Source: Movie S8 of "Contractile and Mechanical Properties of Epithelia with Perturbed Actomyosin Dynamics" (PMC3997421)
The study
The authors film the amnioserosa, the epithelium that fills the dorsal gap in the epidermis of living Drosophila embryos during dorsal closure. They alter myosin phosphorylation or actin polymerization in it, and measure cell contraction, the response to laser cuts, the cytoskeleton and adhesion.

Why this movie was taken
It is part of the live imaging of the cytoskeleton in perturbed embryos, with no laser cut described. The amnioserosa driver (ASGal4) expresses a constitutively active form of the formin Diaphanous (UASDiaCA), used to increase linear actin polymerization. The embryo carries ubiECadGFP (E-cadherin, cell-cell junctions) and zipperYFP (non-muscle Myosin II heavy chain). The view is a single two-colour panel. The colours are not stated; from their patterns, green is probably myosin and red E-cadherin, but this is unsure. Frames are 15 s apart, 60 frames, about 15 min in all. No clock or scale bar is visible in the frames seen.

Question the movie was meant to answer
Where is myosin within amnioserosa cells when Diaphanous is constitutively active, and how do its distribution and the cell outlines behave over time?

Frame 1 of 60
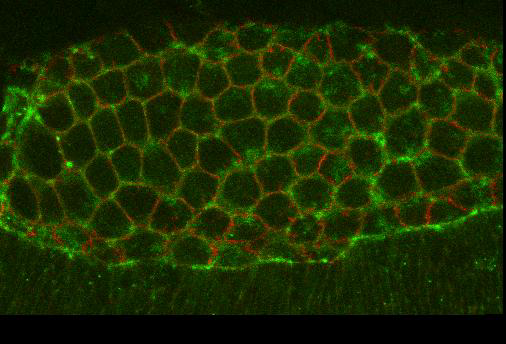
The amnioserosa is a sheet of large, flat cells that fills the dorsal gap in the embryo's epidermis, and its contraction helps draw the two epidermal flanks together. In wild-type embryos, myosin II pulls on actin in transient networks under each apical surface. E-cadherin junctions pass that force between neighbours, and a supracellular actomyosin cable in the bordering epidermis adds tension. Here the amnioserosa alone expresses active Diaphanous, a formin that elongates unbranched actin filaments, so the movie asks where myosin settles and how cells behave when linear actin is in excess.

The gap is still wide open and the sheet is intact, with continuous junctions. Taking the two signals by their patterns, which is not certain, myosin runs along many cell borders together with E-cadherin, while most cell centres hold little of it. Only some cells carry diffuse medial patches, which may be apical networks caught mid-pulse. Most outlines are smooth and taut-looking rather than wavy, consistent with junctions under tension, though shape alone cannot prove it. Myosin is strongest in the cable along one epidermal margin and in the tissue at one end of the gap, probably near a canthus. One frame cannot show whether the cells are pulsing.

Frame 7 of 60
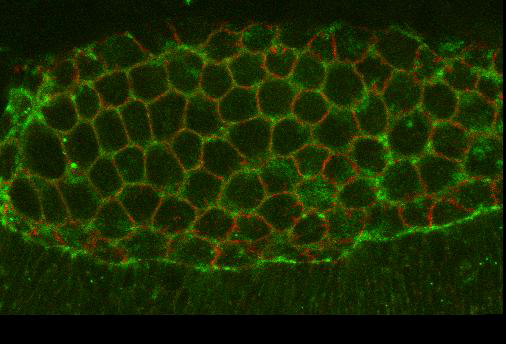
Individual amnioserosa cells are assembling and losing medial myosin networks on their own schedules, which supports the earlier suggestion that the diffuse patches are transient. Over about 90 s, a cell a few rows in from the sharp bend in the cable fills with a myosin meshwork from about the third time point and still holds it. Its small neighbour loses the myosin it had, as do two larger cells further into the sheet. Because neighbours change in opposite directions, a sheet-wide focus shift cannot explain this.

The network appears to be contractile: as the filling cell gains myosin, its junctional outline shrinks by about 10%, while one of the large cells that is emptying relaxes by about 5%. Another cell, below the large cell beside the rounded one, fills and shrinks about 7%. Medial myosin usually accompanies apical contraction in wild type too, so active Diaphanous has not abolished this coupling.

Myosin along borders is steadier: the patches at vertices around the rounded cell persist throughout, as does the marginal cable. Excess linear actin might stabilise this cortical pool, but without a control that is a guess.

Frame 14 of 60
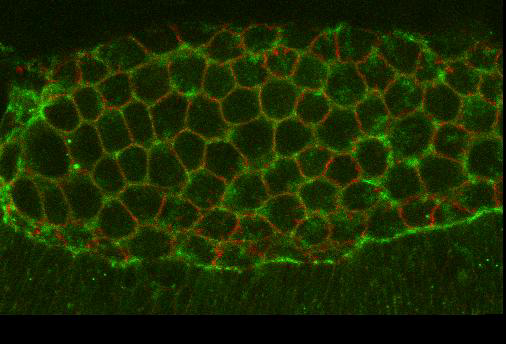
Medial myosin in these cells does turn over, and cell area follows it. The meshwork that filled the cell near the bend in the cable is still dense about 30 s into the interval, has largely dispersed by about 60 s, and is gone now, a lifetime of roughly two minutes; as it clears, the cell re-expands by about 5%. A smaller cell between it and the margin gathers a compact medial focus that lasts at least 45 s, and this cell shrinks by several per cent before starting to relax. The large cell beside the rounded one stays empty at first, then begins to fill again over the last 15–30 s. Active Diaphanous has therefore locked neither the network nor the outline in place, although the area changes are small.

Border myosin is less static than I described: around the rounded cell, the separate patches have spread into a nearly continuous ring, and a straight, bright myosin bar has formed along a nearby border. Flow from medial networks or local recruitment onto excess linear actin could each explain this. Junctions stay smooth and the marginal cable holds.

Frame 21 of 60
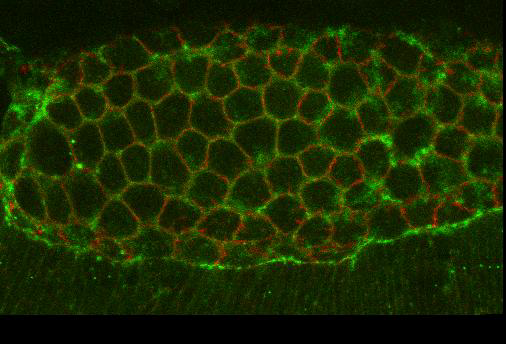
Myosin in neighbouring amnioserosa cells is shifting between medial and border pools. Beside the rounded cell, a large cell still has a diffuse medial network at first, thins it over about 45 s and is nearly clear by 75 s. As it empties, the focus at its lower vertex thickens and spreads along the short border with the next cell. That neighbour, almost empty before, then gains a diffuse network of its own, denser near that border, and shrinks by nearly 10% as it does so. The sequence fits medial myosin coalescing at the cortex. Fresh recruitment from the neighbour is equally possible, since the signal cannot show which side of the junction holds the myosin.

The straight bar I described was short-lived: it breaks up within about 30 s as the cell beneath it gains medial signal. The ring is now lopsided, strongest facing the large cell. Border myosin in the presence of active Diaphanous is therefore partly dynamic, although the marginal cable persists. The large cell itself barely changes area, so a weak medial network does not always produce a measurable contraction, whereas its neighbour's denser one does.

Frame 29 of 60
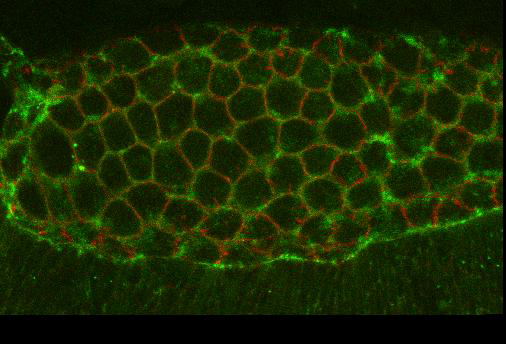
Medial myosin recurs again in the same cell. The large cell beside the rounded one stays almost empty for most of this interval, then gains a diffuse network over the last 15 to 30 s, about two minutes after its previous one cleared, and its outline tightens by about 5% as it fills. Its lower neighbour does the reverse: the network it had just gained thins within about 45 s and is gone by about 60 s. The small cell near the bend in the cable also disperses its medial myosin. On the rounded cell's other side, further from the cable, a large cell fills and empties within about 90 s and contracts by roughly 8%, then stops shrinking. With active Diaphanous, assembly and disassembly therefore still cycle out of step between neighbours.

Border myosin outlasts these networks, staying dense on the rounded cell's face toward the large cell and along the large cell's lower edge. The rounded cell's E-cadherin outline shrinks by nearly 10%, so its narrowing is contraction and not just a thicker cortical band. Probably linear actin there offers myosin a longer-lived scaffold, but this remains untested. Cells around these dense pools lose about 2% of their summed area; those nearer the canthus lose about 1%.

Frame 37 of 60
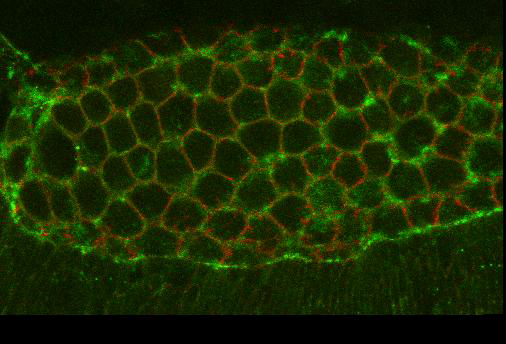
The large cell beside the rounded one completes another medial myosin cycle. Its network persists for about 30 s, thins by 45 s and is essentially gone by 60–75 s, roughly three and a half minutes after the previous clearance. Again its lower border becomes a denser, nearly continuous myosin band as the centre empties, then starts to break into patches by the end. This repetition strengthens the idea that medial myosin coalesces at the cortex, though local recruitment or myosin in adjoining cells remains possible. The cell stays several per cent smaller than before this pulse, as if the contraction were retained.

Meanwhile, two adjacent cells nearer the bend in the cable fill with diffuse myosin from about 45–60 s and keep it, while the cell above the large one gathers a small central focus. The larger of the pair, which had re-expanded while empty, shrinks by about 10% as its network builds, so medial assembly is again tied to contraction. Border pools also turn over: the rounded cell's ring thins, weakening my earlier case for a longer-lived scaffold there. Active Diaphanous thus permits repeated asynchronous contractile cycles, small in amplitude.

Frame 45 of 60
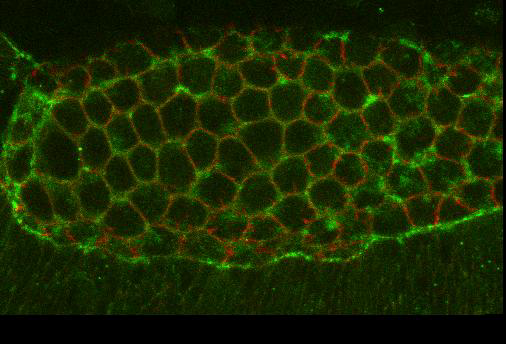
The large cell begins a further medial myosin cycle. Its centre stays nearly empty for over a minute, then gains a diffuse network over roughly the last 15–30 s, more than two minutes after it last cleared. The spacing resembles the previous cycles, so recurrence looks fairly regular, though a few episodes in one cell do not make a clock. Both cells below it start filling earlier, from about 45 s, and now hold myosin, so these neighbours are not strictly alternating. All three shrink as they fill, by about 5–10%.

Nearer the bend in the cable, the larger of the paired cells loses its network by about 60–75 s, while a small cell beneath it, against the marginal rows, gathers its myosin into a compact focus. This small cell's outline tightens by several per cent, so the condensation probably reflects contraction of its network.

While the large cell is empty, myosin along its side border tightens into a narrow bar, then loosens slightly as medial signal returns. This fits exchange with the cortex, though recruitment from either neighbour remains possible. The smooth junctions and marginal cable persist.

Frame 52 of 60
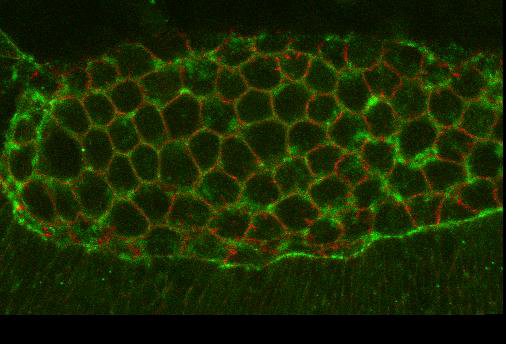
The large cell finishes this medial myosin cycle. Its network thins within about 30 s and is essentially gone by 60 s, roughly three and a half minutes after the last clearance, matching the earlier interval. Its lower neighbour holds a medial focus longer and empties by about 75–90 s, so the pair are offset rather than strictly alternating.

As both empty, the myosin on their shared border thickens into a dense, elongated loop with two strands. This may be cortical myosin on both sides of one junction, supplied by both cells, although a local membrane fold could look similar. A large cell further from the cable also thins its diffuse network while an off-centre patch concentrates near one corner, and its outline shrinks by almost 10%. The small cell between them and the cable gains diffuse signal and contracts by more than 10%, and the compact focus near the bend weakens.

Active Diaphanous still permits repeated medial-to-border redistribution, with smooth outlines. The large cell relaxes slightly as it empties, but the cells around the dense border pools together lose about 3% of their area, so small contractions are adding up there.

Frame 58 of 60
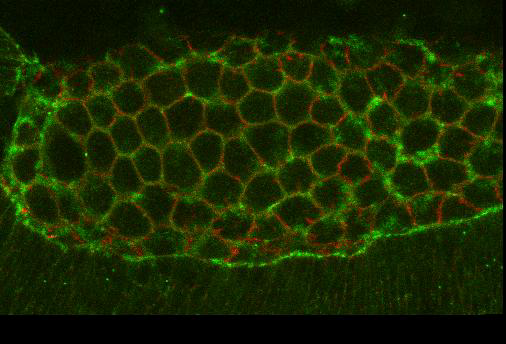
Medial myosin networks keep turning over cell by cell across the amnioserosa, but the large cell followed so far is in its empty phase. Its centre stays clear for all 90 s, so no new cycle has begun. Its recent pauses lasted about two minutes or more, so this does not contradict the rhythm.

The dense two-stranded myosin loop on its lower border persists, which makes a brief membrane fold less likely but does not show which cells supply it. Further from the cable, a cell gives the clearest case of contraction: its diffuse network dims as a compact focus builds at one corner, then medial signal spreads along other edges and back into the centre over the last 15–30 s while the corner focus remains. Its outline shrinks by about 13% throughout, so contraction does not pause when the network condenses. Flow into the corner is probable, though local recruitment is possible. Meanwhile a small cell nearer the cable empties and relaxes slightly, and another against the cable fills and shrinks.

With active Diaphanous, then, myosin cycles between diffuse networks and dense cortical pools, and the cells around the densest pools contract together, by about 2.5% of their summed area here.

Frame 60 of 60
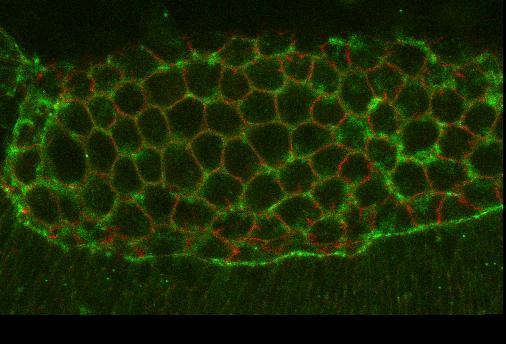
The large cell stays in its empty phase, so its next medial myosin cycle has not clearly begun when the movie ends. By my earlier timings it has now been clear for nearly three minutes, slightly longer than its previous pauses; another network was only just due, so this neither confirms nor breaks the rhythm. Over these 30 s the two myosin strands on its lower border draw together into one thicker mass. That could be cortical compaction, or a slight focal shift closing the gap between them. Further from the cable, the cell with the corner focus keeps it, weakened, while its medial network brightens and its outline goes on shrinking; the rounded cell beside it gains faint medial signal.

Across the movie, active Diaphanous leaves myosin prominent at cell borders and corners but still permits asynchronous medial assembly and clearance, and cells shrink as their networks build. Outlines stay smooth. The contraction accumulates: cells in the region of dense border pools lose about 17% of their summed area in 15 min and the large cell about 15%, while those nearer the canthus lose only about 5%. Excess linear actin probably favours dense cortical pools and limits how far each pulse deforms the cell, but movies of one embryo cannot prove that cause.

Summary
The amnioserosa is a continuous sheet whose myosin networks pull on actin and, through E-cadherin junctions, on neighbouring cells. Each followed cell expressing active Diaphanous keeps assembling and clearing medial myosin out of step with its neighbours. The best-followed large cell held a network at the start, cleared it at about 2 min, and after refilling cleared it again at about 5, 8.5 and 12 min. It was still empty at 14.75 min, when the next was only just due. Across the sheet the median interval between strong medial peaks is about 4.4 min, close to the 248 ± 64 s area period reported for wild-type cells [PMC3174941].

These networks contract the cells. In most cells area falls as medial myosin builds and stops falling or recovers as it clears; single pulses in the clearest cells reach 7–12%. As networks disperse, nearby border or corner pools often thicken, suggesting coalescence at the cortex, though local recruitment is possible. Some pools broke up within a minute; others lasted minutes. Junctions stayed intact and mostly smooth.

The contractions leave a net change in one region. Away from the canthus in view, where border pools are thickest, cells lost about 17% of their summed area in 15 min. Those in the middle and nearer the canthus lost about 4–6%.

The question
The movie answers it largely. Myosin lies mainly along cell borders and at corners, with intermittent diffuse medial networks, from frame 1 through frame 60. Frames 1–14, 14–21, 29–37 and 45–52 show networks forming and clearing with small area changes. Frames 52–60 show a dense border pool persisting while the adjoining cells are largely empty. Outlines stay smooth.

The authors' wild-type movie with the same markers gives a comparison. There, medial myosin gathers in compact foci, borders hold little more myosin than the cell centres, and outlines are often wavy. The cells are about 330 µm², against about 93 µm² here. Their area fluctuates by about 6% (standard deviation) against 2% here, yet in both embryos contraction follows medial myosin. Active Diaphanous is thus associated with smaller, smoother cells, myosin moved toward the cortex, and damped but not uncoupled pulses. The same signal forms medial foci in wild type, which supports reading it as myosin. This is one embryo of each, perhaps not the same stage, so the cause is not proved.

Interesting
1. Myosin differs regionally. Cells toward the canthus in view hold little medial myosin and fluctuate weakly, while cells further away carry thick border and corner pools, have more than twice the medial fluctuation, and shrink most. Driver strength, developmental patterning or sheet curvature could explain this. I am fairly sure of the difference, not its cause. Z-stacks with a tagged DiaCA would test it.

2. Some borders, including those around a small cell beside the rounded one and several near the cable, look rich in E-cadherin but poor in myosin across frames 1–60. Elsewhere, junctional myosin is highest where E-cadherin is low, and stretching cells moves myosin to junctions and arrests pulses [PMC6291457]. Stretched, smooth junctions might therefore help hold myosin at the cortex here, besides any direct effect of linear actin. Confidence is moderate, because separating GFP from YFP is difficult. Laser cuts and E-cadherin FRAP would test it.

3. The canthus end moves inward by about 6.5 µm, over half a cell width. The distance from the canthus to mid-sheet cells does not change (about 56 µm), whereas from mid-sheet to the far cells it shortens from about 64 to 58 µm. The canthus-side cells are thus carried along while the myosin-rich region shortens, as expected if that region pulls. Embryo roll or canthus advance could contribute. Three-dimensional tracking with epidermal landmarks would distinguish these.

